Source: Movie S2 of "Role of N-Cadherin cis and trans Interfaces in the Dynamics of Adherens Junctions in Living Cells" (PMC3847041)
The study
Cadherins are calcium-dependent adhesion molecules that bind each other across a cell contact (trans) and side by side on one cell (cis). The authors mutate these binding interfaces in N-cadherin and study cell junctions in living cells.

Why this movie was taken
It tests how already formed junctions respond to removal of extracellular calcium. The cells are mouse L fibroblasts, which lack their own cadherins, stably expressing N-cadherin fused to the fluorescent protein Venus (shown in grey). Four labelled panels: WT (top left); W2A, which blocks the trans strand-swapped dimer (top right); R14E, designed to block the intermediate trans X-dimer (bottom left); V81D/V174D, which targets the cis interface (bottom right). Confocal imaging at 30°C, one frame every 5 min. The printed clock runs from -15 to 60 min; after a 15 min baseline, 5 mM BAPTA, a calcium chelator, is added (label at top right). Scale bar probably 10 µm, as in the matching figure.

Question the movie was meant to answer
Does the N-cadherin signal at cell-cell contacts change after calcium chelation, and does any response differ between the four forms?

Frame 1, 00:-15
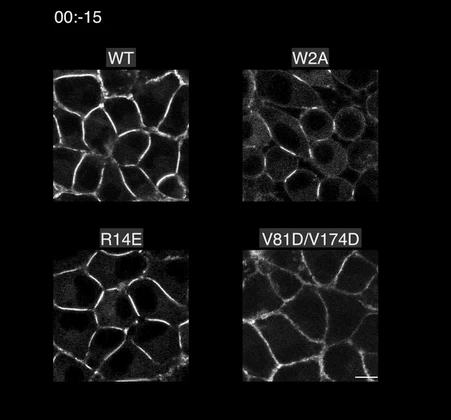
These L fibroblasts make no cadherin of their own, so N-cadherin-Venus is the adhesion receptor under test. Calcium ions between its extracellular domains stiffen the ectodomain, letting molecules on facing cells exchange N-terminal strands, anchored by Trp2, into a trans dimer. In structural and biochemical work, the X-dimer is a transient intermediate that speeds both formation and dissociation of that swapped dimer, while cis contacts help order cadherins into clusters. Inside the cell, catenins link the tail to actin. BAPTA will strip the calcium, asking which bonds keep formed junctions together. If the X-dimer is the normal exit route, R14E contacts should outlast wild type.

At this baseline, wild-type cells are packed into a sheet, with N-cadherin concentrated along nearly every border. R14E cells also build sharp, strong contacts, so the mutation does not prevent junction assembly. W2A cells adhere poorly: many are rounded with gaps between them, and cadherin is spread dimly over the cell, apart from short bright segments where neighbours touch. Those segments may reflect residual X-dimer binding, or partly two membranes lying together. V81D/V174D cells remain joined, but their cadherin lines look grainier and more uneven, perhaps reflecting looser clustering.

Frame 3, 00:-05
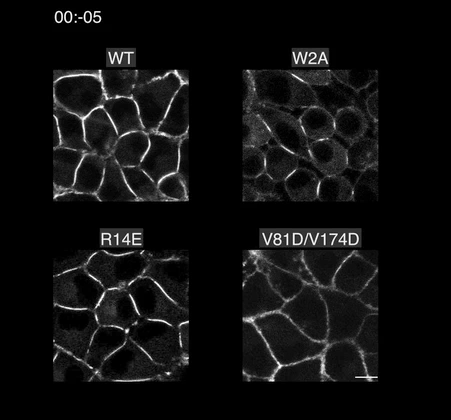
With calcium still present, all four lines hold their adhesion in a near steady state, and the same neighbours stay joined through these 10 min. That constancy need not mean frozen molecules: in other cells, photobleaching shows that junctional cadherins keep exchanging, so a steady border probably reflects balanced arrival and departure, with the calcium-stiffened ectodomains rebinding after they let go. Wild-type and R14E borders flex slightly but keep their N-cadherin, and the V81D/V174D contacts stay continuous and grainy.

W2A cells stay rounded, and most of their short cadherin-rich segments persist where neighbours touch. This fits weak but lasting binding, though stable membrane apposition could look the same. Contact signal shows no general decline, so bleaching or spontaneous drift is slow over this period, and a prompt, widespread loss after BAPTA would be hard to blame on either.

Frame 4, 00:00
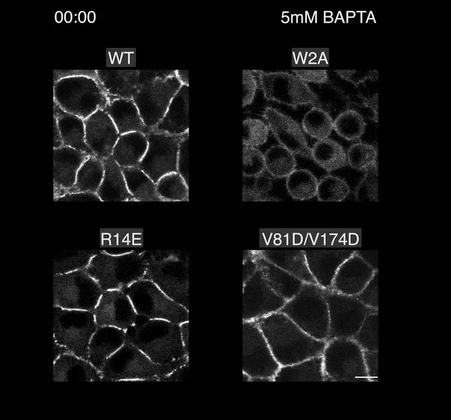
Chelation has already released the W2A contacts. Within this one interval the short cadherin-rich segments vanish, the cells round further, and N-cadherin spreads evenly around each surface. Some neighbours still touch but show no enrichment there, so the earlier segments were probably calcium-dependent binding rather than just two membranes lying together. This suits an X-dimer, which forms around the calcium-binding linker between the first two ectodomains and has no swapped strand to hold it.

Wild-type junctions are beginning to yield. Several borders turn beaded or frayed and some fade, while others, such as those around the central cell, stay strong. R14E borders also break into segments with small gaps at cell corners, yet long stretches persist. Strand-swapped dimers therefore seem to outlast the first calcium loss, probably because they unbind slowly. V81D/V174D contacts barely change, so weakening the cis interface has not caused immediate collapse, though slightly different chelator timing between recordings could contribute.

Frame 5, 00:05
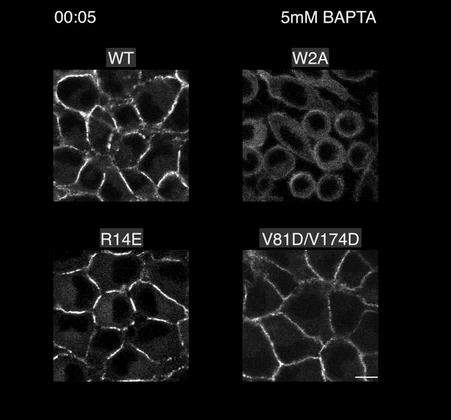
Wild-type junctions are now coming apart piece by piece. The central cell, whose borders were among the strongest at 00:00, has lost much of its continuous N-cadherin line, leaving beads and short bars, while contacts around several neighbours remain bright. One border beside it even brightens into a compact bar. Such patchy change suggests that clusters fail or gather locally, perhaps because unbound stretches shift cortical tension onto the remaining bonds, rather than every dimer releasing at one rate.

R14E borders keep most of their bright segments, and the same neighbours stay joined. Both lines still hold a little over four-fifths of their baseline border signal, so blocking the X-dimer route makes no clear difference yet. V81D/V174D cells remain connected but lose the most in this interval, about a quarter of their border signal; their lines thin and the central cell's upper border becomes punctate. Their junctions are therefore weakening too, although a small focus shift could contribute.

W2A cells draw further apart, and some touching pairs separate, as expected once trans binding is gone. One rounded cell carries a bright crescent on an edge that now faces a gap, so this is probably gathered membrane or cadherin rather than adhesion.

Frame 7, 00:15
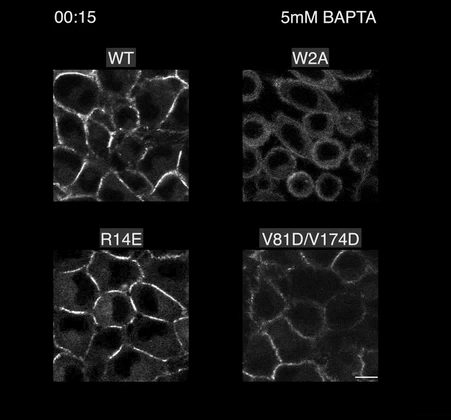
V81D/V174D junctions are now giving way across much of the sheet. By 00:10 the central cell's upper border and several cell corners have frayed, and by 00:15 its angular outline has become a small, faint ring, with little N-cadherin left between many neighbours. This rounding suggests that cortical tension is no longer balanced by adhesion, and makes a focus shift an insufficient explanation for the dimming. Without cis contacts, trans dimers may unbind more independently and freed cadherins diffuse away before rebinding, although a lower starting density could have the same effect. Contacts toward the lower left still hold.

Wild-type loss stays patchy: the central cell's right and lower borders are reduced to fragments, while the bar on its other side lengthens and stays bright, and many outer junctions remain strong. R14E cells keep their neighbours and most sharp borders, with some dimming at weaker contacts. They now hold nearly four-fifths of their baseline border signal against under two-thirds in wild type, which fits the slow release of swapped dimers seen in solution when the X-dimer is blocked in P-cadherin (PMC5206748). W2A cells show no general return of contact enrichment; one rounded cell keeps a bright crescent that formed on a free edge.

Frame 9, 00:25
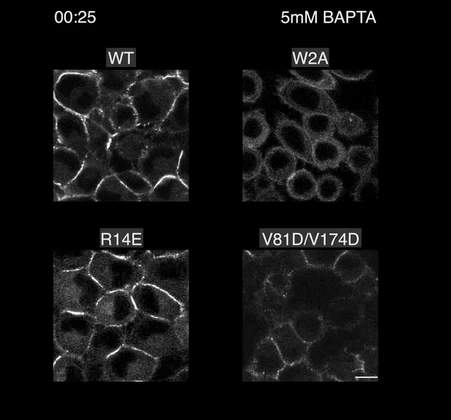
The V81D/V174D junctions are now failing even where they had held. By 00:20 the cell to the left of the central one has shrunk and its border has frayed, and by 00:25 only scattered cadherin puncta mark it. The central cell's ring dims further, and the lower-left contacts thin into beads as that cell pulls inward. The puncta could be surviving clusters, retraction fibres or internalised cadherin; these images cannot tell. Loss that spreads while cells retract suggests that contraction overloads the remaining trans bonds, which have less lateral support to keep them clustered.

R14E junctions also yield slowly: the central cell's lower border dims, and contacts with the cell at the right edge largely fade, though the longest borders stay at least as bright as before chelation. Blocking the X-dimer therefore does not prevent release. Diffuse cadherin signal in most R14E cell bodies has also climbed since 00:05, perhaps from internalised cadherin or from cells thickening as they contract.

Wild-type cells lose a little more around the centre, where a cadherin-poor space, probably a gap, opens below the central cell, but they keep many outer junctions. W2A cells stay largely unbound. The crescent on one W2A cell has narrowed to a bright patch where it touches a former partner; because it began on a free edge, renewed binding is doubtful.

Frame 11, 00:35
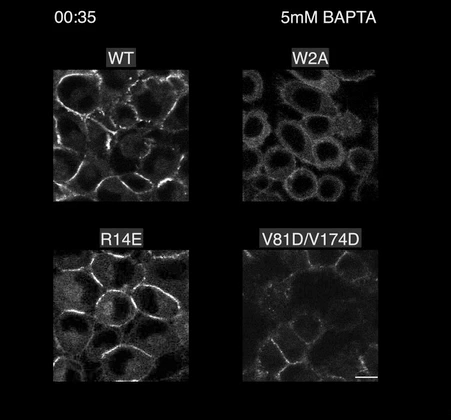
Wild-type adhesion has entered a slow phase, with local failures among the outer junctions that had held. The border near the right edge breaks into beads, the bright cap on the lower-right cell turns ragged as its side contacts fade, and the lens-shaped cell beside it narrows, with gaps opening at one tip. Cells are probably contracting against fewer bonds, so junctions give way first at corners and ends, where peeling force concentrates. Yet a thin oblique border above the bar becomes brighter and sharper, probably as cells shift and their contact turns upright, so the sheet is rearranging and not only falling apart.

R14E cells show the same mechanics: the central cell rounds up and corners open, yet the long borders with its neighbours keep bright N-cadherin. Its weaker borders dim and the lower cell's border shortens. Slow unbinding would let these segments resist the pull longest. R14E still retains somewhat more of its starting border signal than wild type, but the difference is not growing, and starting densities may differ.

V81D/V174D loss has nearly stopped, with about one-seventh of the baseline border signal left. The upper-right cell loses much of its outline, while a fork of lower-left borders and two short upper borders persist, so some trans bonds survive without normal cis contacts. On one W2A cell the bright contact patch is fading, which suggests no lasting adhesion.

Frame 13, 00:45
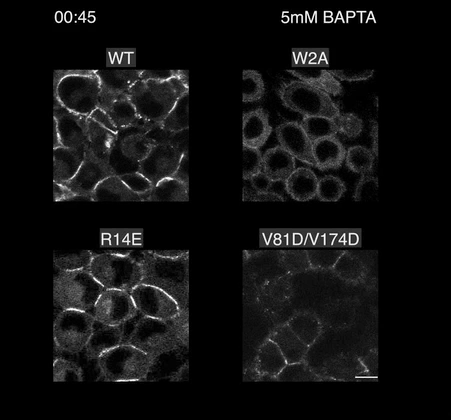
R14E junctions now break along their own length, leaving strongly bound segments separated by weak gaps. The central cell's N-cadherin border, nearly continuous along its upper side at 00:35, has become separate arcs by 00:45. Its oval neighbour keeps long upper and lower borders but loses continuity at the lower right. Dark spaces open below the central cell, where it has pulled off its neighbours. The surviving arcs stay bright, so bonds probably persist in dense clusters while neighbouring stretches let go under cortical tension; blocking the X-dimer does not abolish this process.

Wild-type loss has almost stopped. The bar beside the central cell shortens and widens into a diffuse patch, perhaps a tilting or collapsing contact, but many outer borders hold and the cap on the lower-right cell is smooth again. The right-edge border stays dim. The dark space around the central cell now wraps two of its sides, consistent with that cell having detached from most neighbours. R14E keeps only a modest lead in retained border signal.

V81D/V174D cells have stopped losing border signal. Their lower-left fork and short upper borders are about as bright as at 00:35, and the central cell is a small rounded ring still held by a thin contact to one neighbour. The W2A contact patch is gone, and no recovery appears.

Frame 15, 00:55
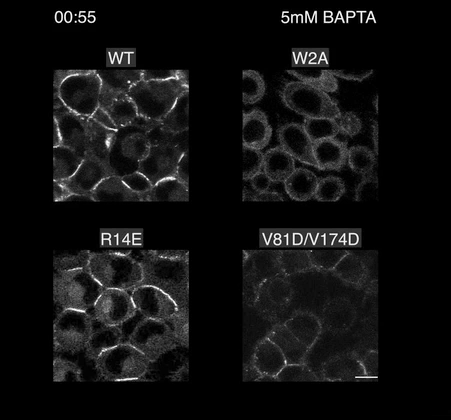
Junction loss in wild-type cells is now very slow, and what remains is a resistant set of contacts. They keep nearly all the outer borders they had at 00:45; only the diffuse patch beside the central cell narrows a little and the lower part of the right-edge border breaks into faint beads. The surviving strand-swapped dimers may sit in dense clusters where freed cadherins rebind before diffusing away, or residual calcium may still support some bonds.

R14E cells lose more over these 10 min. The oval cell's lower border, bright at 00:45, largely fades by 00:50 and does not recover, as a gap opens between that cell and the one below, while its upper border stays strong. Adhesion can therefore fail on one side of a cell within five minutes and hold on the other, as expected if a weakened contact gives way all at once under tension. With this step, R14E and wild type retain similar fractions of their starting border signal, so these fields no longer show a clear R14E advantage. Because the X-dimer forms around the calcium-binding linker, chelation may have closed that exit route in wild-type cells too.

V81D/V174D cells hold their few lower-left borders almost steady, with faint rounded outlines elsewhere. W2A cells show no lasting contact recovery.

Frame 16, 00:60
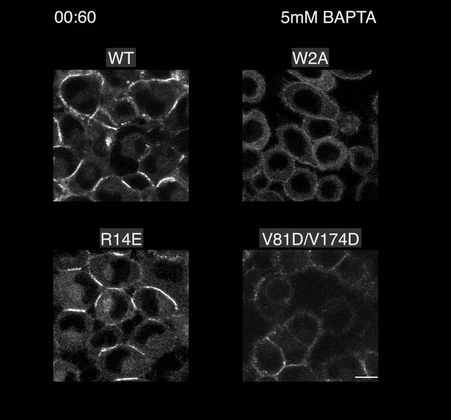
Calcium-starved junctions keep eroding from their ends and corners, while the best-bound stretches hold. In wild-type cells, the large upper-left cell's N-cadherin border becomes dimmer and more beaded, the patch beside the central cell shortens a little further, and the lens-shaped cell loses most of its faint lower outline but keeps bright segments on two sides. R14E cells open a gap at the corner between the central, upper and oval cells, yet the arcs beside it stay sharp, as expected if tension peels contacts at their margins while dense clusters of slow-releasing strand-swapped dimers resist.

V81D/V174D cells keep their thin lower-left borders at a steady brightness, and the central cell's ring has widened again since 00:45, so it may be relaxing or re-spreading, or a different level of it may be in focus. W2A cells touch in places but show no more than their apposed surfaces would give.

Over the hour, W2A contacts released first and V81D/V174D contacts followed, falling to about one-sixth of their baseline border signal, while wild-type and R14E contacts each kept about half. Strand swapping therefore appears essential for resistance and cis contacts supportive. R14E lost its border signal later than wild type but ended at the same level, and one field per line cannot establish slower release.

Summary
N-cadherin joins cells when calcium-stiffened ectodomains exchange N-terminal strands across a contact. Cis contacts are thought to order these trans dimers into clusters, and the actin cortex pulls on them. From -15 to -05 min, wild-type, R14E and V81D/V174D cells kept continuous junctions, whereas W2A cells held only short cadherin-rich segments. By 00:00, the first frame labelled BAPTA, W2A cells had lost these segments and rounded further, with N-cadherin spread around their surfaces. Wild-type borders then failed piecemeal from 00:00 to 00:25, mostly around the central cell, and changed little afterwards, several outer contacts lasting to 60 min. V81D/V174D junctions changed little at 00:00, weakened from 00:05, largely collapsed between 00:05 and 00:25 as cells rounded, then held a small remnant. R14E junctions eroded gradually throughout, leaving sharp segments at 60 min. Failure at corners, beside lasting bright stretches, suggests that tension peels contacts at weak points while dense clusters of strand-swapped dimers resist.

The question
Yes, contact N-cadherin falls after chelation in all four lines, and the steady baseline (-15 to -05) makes drift or bleaching an unlikely main cause. The forms differ. W2A enrichment disappears by 00:00, apart from one bright crescent that forms on a free cell edge, briefly touches a neighbour and is gone by 00:40. V81D/V174D keeps about one-sixth of its baseline border signal from 00:25. Wild type and R14E each keep about half at 60 min. R14E kept more at 00:15 to 00:25 (about 79 then 69%, against 63 then 57% in wild type), as expected if X-dimers help strand-swapped bonds release, but the lead shrank and was gone by 60 min. The X-dimer sits around the calcium-binding linker, so chelation may disable that route in wild type too. The movie answers partly: the response and the two extremes are clear, but one field per line, unequal starting intensities and possible focus differences leave R14E versus wild type unsettled.

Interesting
1. V81D/V174D cells lose most border signal by 00:25 and keep only faint rings, whereas W2A cells keep clearly visible surface rings. Freed cis-mutant cadherin may disperse, leave the focal plane as cells round, or be internalised. The dimming is clear, its cause is not; z-stacks and surface biotinylation would distinguish these.

2. R14E cells show a rising diffuse signal across most cell bodies, mainly between 00:05 and 00:25, when its typical level grows by about half, and then a plateau; the other three lines show no such climb then. This could be endocytosed cadherin accumulating, or thicker, contracting cell bodies entering focus. The rise is clear, its cause uncertain. Antibody-uptake assays, or dynamin inhibition with z-stacks, would test it.

3. A wild-type border beside the central cell brightens into a short bar by 00:05, lengthens until about 00:20, and turns into a shorter, wider patch by 00:40 to 00:45. N-cadherin therefore gathers here while neighbouring borders empty. Collapsing membrane may gather resistant clusters, a tilted contact may turn upright, or a junction piece may be engulfed. The sequence is clear in one place, the interpretation uncertain. Correlative electron microscopy with a membrane dye, or calcium restoration to see whether the patch seeds a new contact, would help.

